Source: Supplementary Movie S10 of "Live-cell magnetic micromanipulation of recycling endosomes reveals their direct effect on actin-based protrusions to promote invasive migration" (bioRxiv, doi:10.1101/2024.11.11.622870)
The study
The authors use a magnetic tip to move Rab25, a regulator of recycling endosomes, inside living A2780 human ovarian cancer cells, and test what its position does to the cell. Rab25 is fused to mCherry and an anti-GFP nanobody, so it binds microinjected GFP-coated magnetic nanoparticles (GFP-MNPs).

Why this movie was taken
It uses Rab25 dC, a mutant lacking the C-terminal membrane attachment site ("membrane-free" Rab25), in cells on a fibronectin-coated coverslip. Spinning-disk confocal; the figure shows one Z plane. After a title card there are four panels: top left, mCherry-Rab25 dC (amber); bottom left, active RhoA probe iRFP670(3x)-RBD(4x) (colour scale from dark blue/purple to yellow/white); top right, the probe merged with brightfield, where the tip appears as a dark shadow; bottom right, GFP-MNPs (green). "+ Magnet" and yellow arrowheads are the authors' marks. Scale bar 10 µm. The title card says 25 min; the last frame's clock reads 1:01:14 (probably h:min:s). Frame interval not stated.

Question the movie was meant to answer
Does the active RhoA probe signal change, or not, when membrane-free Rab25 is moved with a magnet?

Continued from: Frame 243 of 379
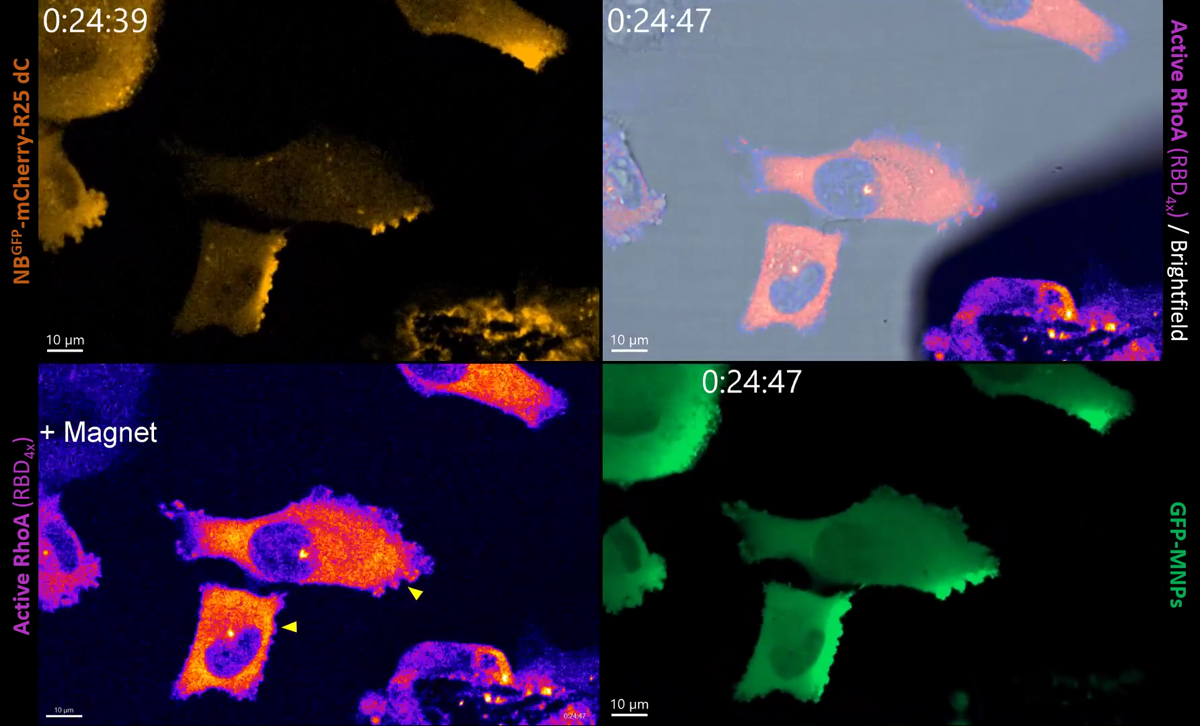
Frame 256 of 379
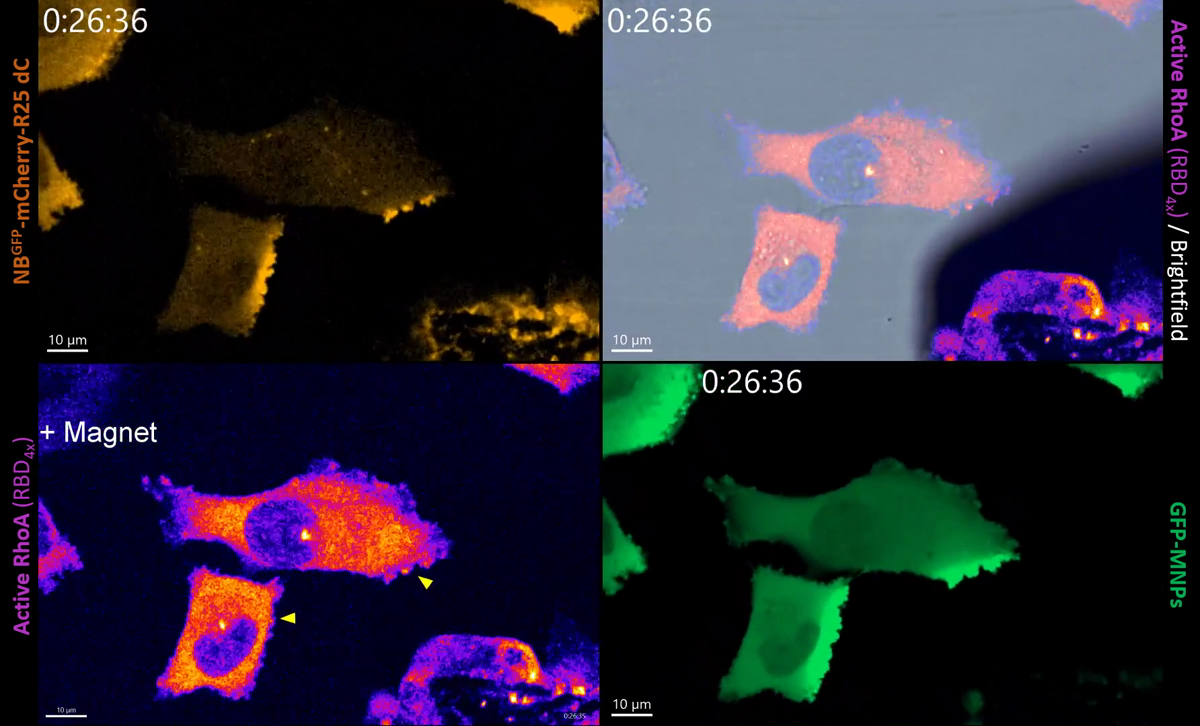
The membrane-free Rab25 stays pressed against the tip-facing edges, and RhoA still shows no matching activation. GFP-MNPs and Rab25 dC remain along the lower cell's whole side and in the small knobs under the central cell's end, so the cargo looks settled in the new field. Along the lower cell's side the probe equals that on the opposite, unloaded side. In the central cell's knobs it averages well below the cell body, with specks that flicker up to or above body level from one moment to the next. A modestly brighter patch sits behind the central cell's end, but it lies inside the cell body, away from the Rab25, and probably reflects thicker cytoplasm.

The outward divergence of cells continues, with the nuclei, the dragged cells and the scale bar all growing together, so it is still image enlargement. The cells have therefore not spread or advanced measurably. The far-left cells are carried toward the edge of the field by the enlargement, so changes in their margins can no longer be followed reliably.

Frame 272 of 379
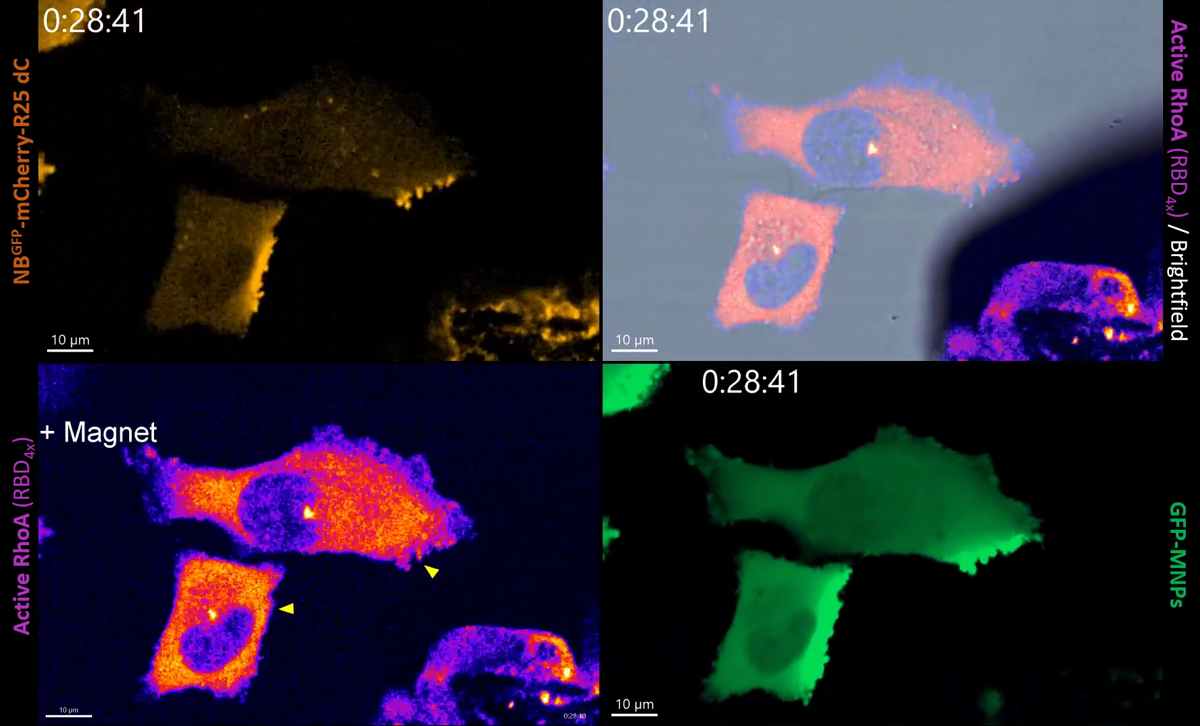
The cells continue to hold membrane-free Rab25 against their tip-facing edges without activating RhoA along them, now nearly half an hour into the clock. Rab25 dC and GFP-MNPs still coincide along the lower cell's whole side and under the central cell's end, where the small knobs have become somewhat more finger-like over two minutes. Because the cargo fills these fingers, magnetic pull may be drawing them out, though their small changes also fit ordinary edge turnover.

Active RhoA probe in the fingers averages about 60% of the cell-body level, with small specks reaching that level, and it forms no band matching the Rab25 along the lower cell's side, where loaded and unloaded sides remain equal. The brighter patch behind the central cell's end persists inside the body, flickering without spreading into the loaded edge. That cell's thin, probe-poor fringe looks slightly wider, but mainly on the side away from the magnet, so it is not a Rab25-directed protrusion and could be a small focus shift. Neither marked cell clearly advances once the continuing image enlargement is discounted.

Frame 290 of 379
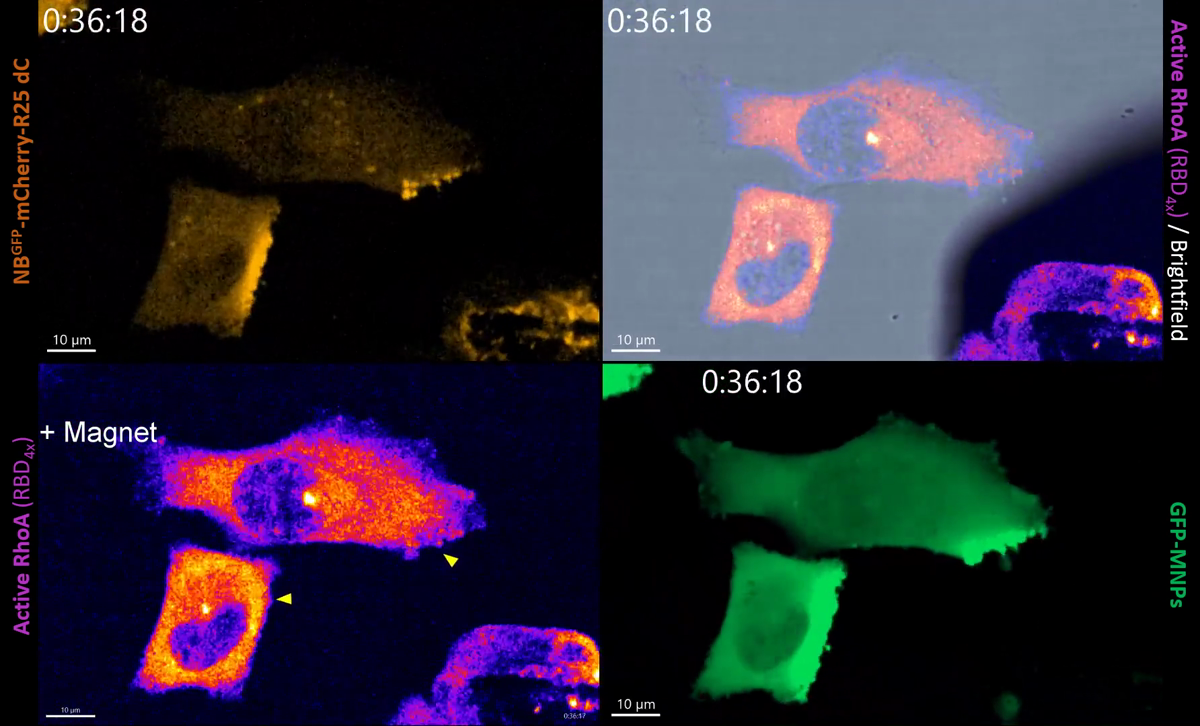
The magnet still holds membrane-free Rab25 at the loaded edges, and after almost eight more minutes RhoA shows no sustained activation confined to those edges. Rab25 dC and GFP-MNPs remain together along the lower cell's tip-facing side and beneath the central cell's end. There the fingers become fewer and blunter despite the continued pull, which weakens my idea that magnetic force was drawing them out and favours ordinary edge turnover.

In the last minutes, brief probe specks in the central cell's loaded knobs rise above the typical cell-body level, then fade, so they are flickers rather than a lasting response. The patch of probe behind that cell's end, which I had described as persistent, fades into the surrounding cytoplasm while its neighbouring Rab25 stays put, so the two are not coupled. The lower cell's body looks brighter for active RhoA probe at the end, but the rise is broad and reaches its unloaded side. It coincides with softer, hazier margins in both cells, so a small focal shift into thicker cytoplasm is more likely than Rab25-driven activation. Neither cell clearly advances toward the tip.

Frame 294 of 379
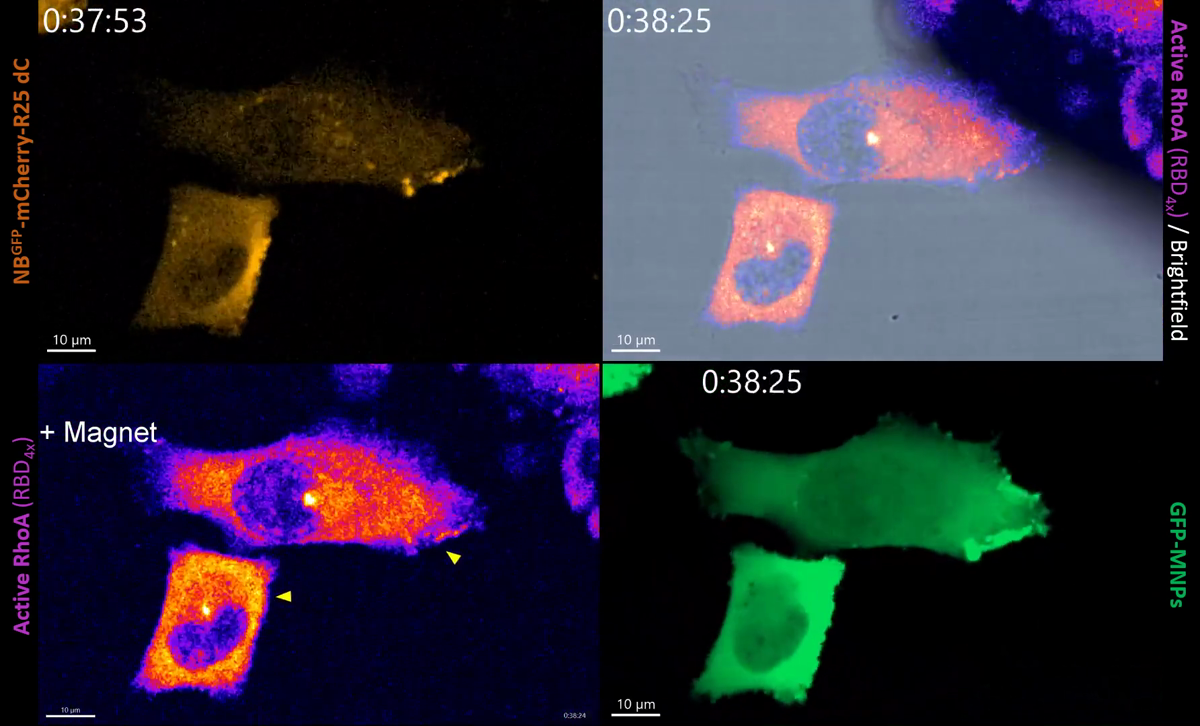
The membrane-free Rab25 partly escapes once the pull is relieved, which supports my view that force, rather than firm anchoring, holds much of it at the edge. The tip leaves for about a minute, and the lower cell's sharp band of GFP-MNPs and Rab25 dC softens into its cytoplasm. In the central cell a cloud of particles spreads inward from the margin, while compact foci under its end persist, probably as aggregates or cargo trapped in the small fingers. The tip then approaches from the upper right, carrying its stuck cells, and by 0:38:25 GFP-MNPs begin lining the central cell's newly facing end. The Rab25 dC panel still shows 0:37:53, so its response to this pull cannot yet be judged.

Active RhoA probe does brighten along part of the residual cargo. From 0:37:22, with the tip away, specks join into a short streak that follows the outer Rab25 focus, becoming about twice as bright as nearby margin at similar depth though still below the cell body. The largest, inner focus shows less. Because it starts without the pull, the streak is not a direct response to it; weak activation, or membrane folding as the fingers collapse, could explain it. The newly loaded end stays weaker than the body.

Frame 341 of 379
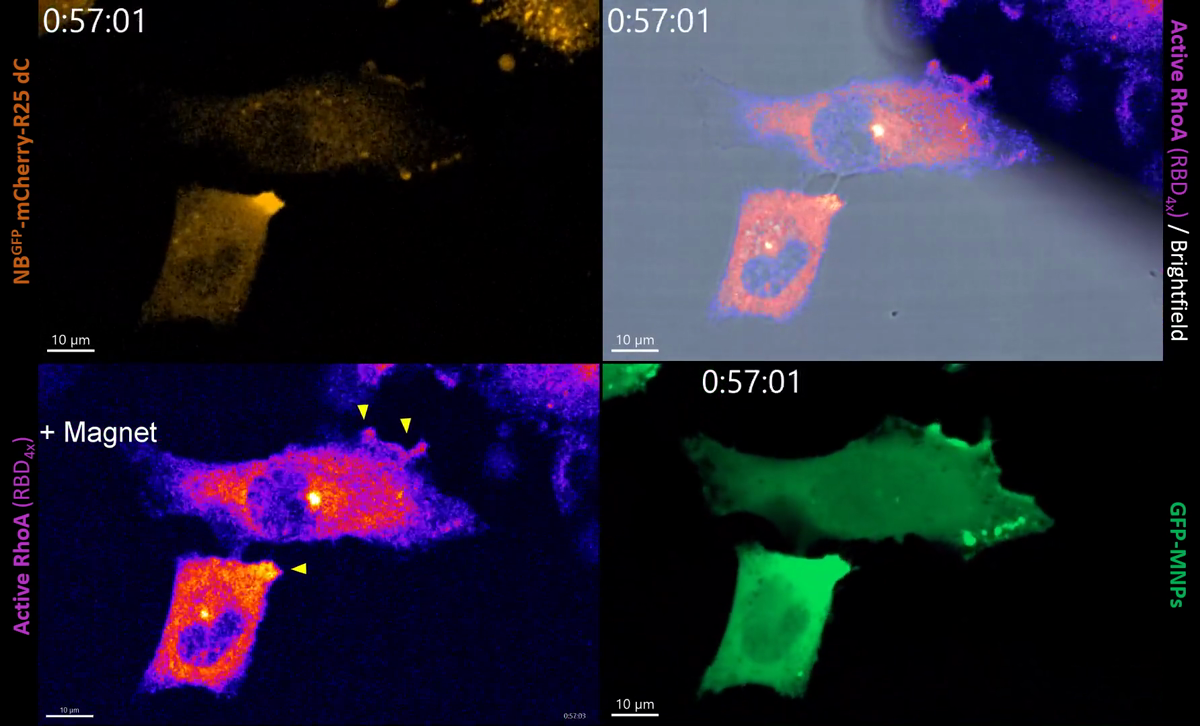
The membrane-free Rab25 follows the magnet to its new side, and for the first time active RhoA probe clearly rises where some of it collects, in both marked cells. Within a few minutes the lower cell's Rab25 dC and GFP-MNPs slide from its side into the upper right corner, which slowly sharpens. The corner's probe climbs above the cell body from about 50 minutes, well after the cargo arrives, while the rest of the cell dims. That lag argues against immediate activation, but the rise weakens my conclusion that the protein alone is insufficient.

The central cell's upper margin gathers cargo into buds and slender fingers. Their probe starts low and grows: a bead between the marked fingers roughly doubles from 0:44:46 to 0:51:53, passing cell-body level while its Rab25 dC declines, and the fingertips reach body level by 0:57:01. Probe peaks match the cargo closely along this otherwise dim margin. Magnetic force probably draws out the fingers, and local thickening or folded membrane could raise the probe without RhoA activation; delayed activation remains possible. The probe streak on the residual foci fades by about 0:45, leaving only faint specks although Rab25 dC stays, so its accumulation does not reliably raise the probe.

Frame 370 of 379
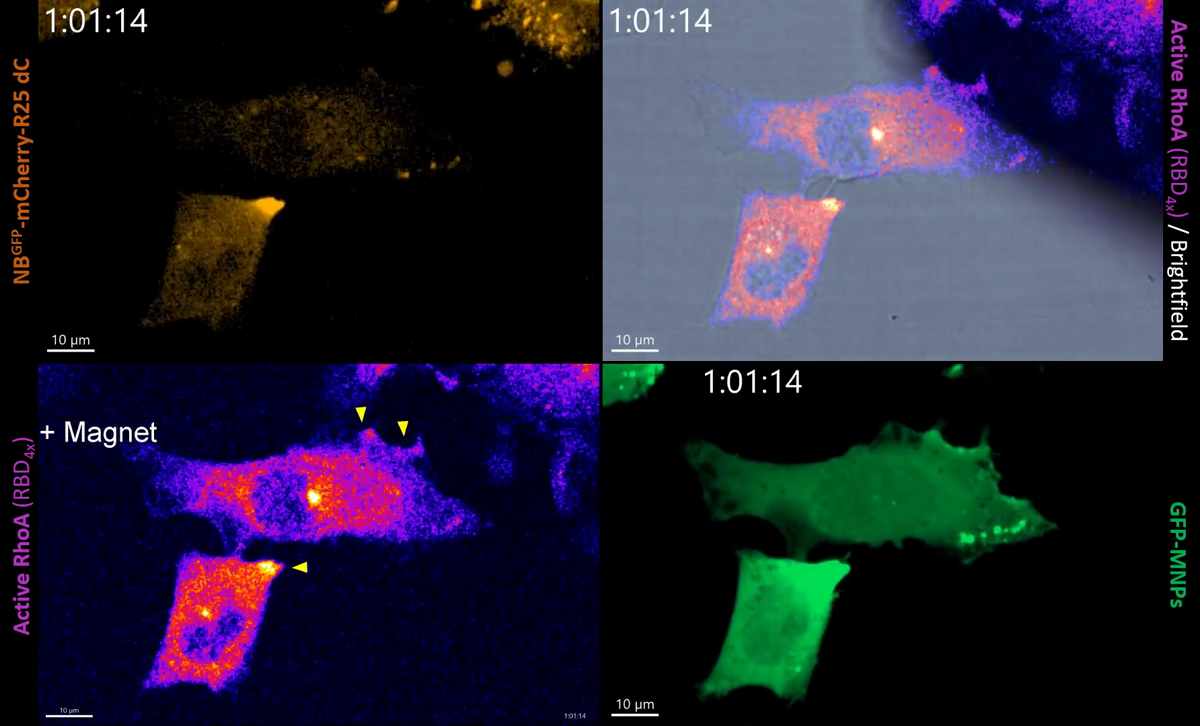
The lower cell keeps its membrane-free Rab25 packed in the tip-facing corner, and the active RhoA probe there rises further over these four minutes, to about 1.7 times the cell body. In the last step the cells look spikier and the thin membrane between the two marked cells shows more clearly, so the focus probably moved toward the coverslip. The corner gains signal while the body and the unloaded corners dim, so focus or simple bleaching does not explain it, and cell thickness alone explains it less well than I suggested. Compacted, folded membrane or weak RhoA activation could both contribute.

The central cell's tip-facing fingers share little of this further rise. They still hold GFP-MNPs, but Rab25 dC there has become faint; one fingertip stays slightly brighter in probe than the dimming cell body and another falls below it. Among the residual foci at the right end, only the outer ones carry small, weak probe specks.

The clock then stops at 1:01:14 and nothing more changes. Across the hour, Rab25 dC gathered repeatedly without consistent RhoA activation, which fits a contribution from the endosome membrane, but the late rises at this corner and in the fingers keep the protein's own effect open.

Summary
Rab25 normally sits on recycling endosomes. Rab25 dC lacks that anchor but binds GFP-MNPs through its nanobody, so a magnet can concentrate the protein largely without endosomes. The RBD probe tests whether GTP-loaded RhoA (and probably RhoB/C) follows.

Rab25 dC starts diffuse. Soon after 1:20, it and GFP-MNPs gather at tip-facing ends within 27 s, forming compact foci by 6:42. They remain there at 15:12, when the magnet has moved, then spread along the newly facing edges, where they persist at 36:18. When the tip briefly leaves, the lower cell's band softens, so force holds much of the cargo. The last pull packs it into that cell's corner and into the central cell's fingers.

Active RhoA probe shows only blebs and flickers at the early foci and edges. A short streak follows a residual focus from 37:22 and fades by about 45 min. Later the probe rises at the lower cell's corner and in the central cell's fingers. Neither marked cell clearly advances toward the magnet.

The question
The movie answers this partly. Through the first two magnet positions, about 35 minutes, concentrated Rab25 dC produces no sustained local probe rise; along the lower cell's side it becomes about four times brighter than on the opposite side while the probe stays nearly equal (frames 188, 207, 243, 290). During the third, the probe at the lower cell's corner climbs from about cell-body level to about 1.7 times it (frames 341, 370), and a bead between the central cell's marked fingers doubles and passes cell-body level at 51:53. Both rises lag the cargo by minutes. The accurate answer is therefore no consistent response, with late local rises in both marked cells, rather than no change. Dependence on endosome membrane, the title card's theme, fits the early result but is not proven. Only two marked cells are followed throughout, focus shifts, the probe bleaches, and this movie has no volume marker, membrane-anchored Rab25 comparison or particle-only control.

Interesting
1. The late corner and finger signal could be weak RhoA activation, a mechanical response to pulling, or folded membrane. The brightening is clear, its cause is not. Pulling GFP-MNPs without Rab25, with a non-binding RBD probe and a volume marker, would separate these.

2. Most cargo slides along the cortex as the magnet moves, but foci at the central cell's right end stay behind to 1:01:14, and one carried a transient probe streak that began while the tip was away. They could be aggregates, cargo trapped in small protrusions, or particles caught on membrane. I am confident of the retention, not its cause. FRAP of Rab25 dC and correlative electron microscopy could tell, and a membrane dye would check whether the pull is truly membrane-free.

3. A compact probe-bright spot at the nucleus of the central, lower and upper cells brightens from 7:09 while the cell bodies dim, and in the first two persists to the end, with little or no Rab25 dC enrichment there. Similar spots are present before the pull in the companion movie of membrane-bound Rab25 (S9), so they are not peculiar to Rab25 dC. They could be a centrosomal or Golgi-associated pool of active Rho, or aggregated probe. Pericentrin and Rab11 staining, the mutant probe and C3 transferase would test this.

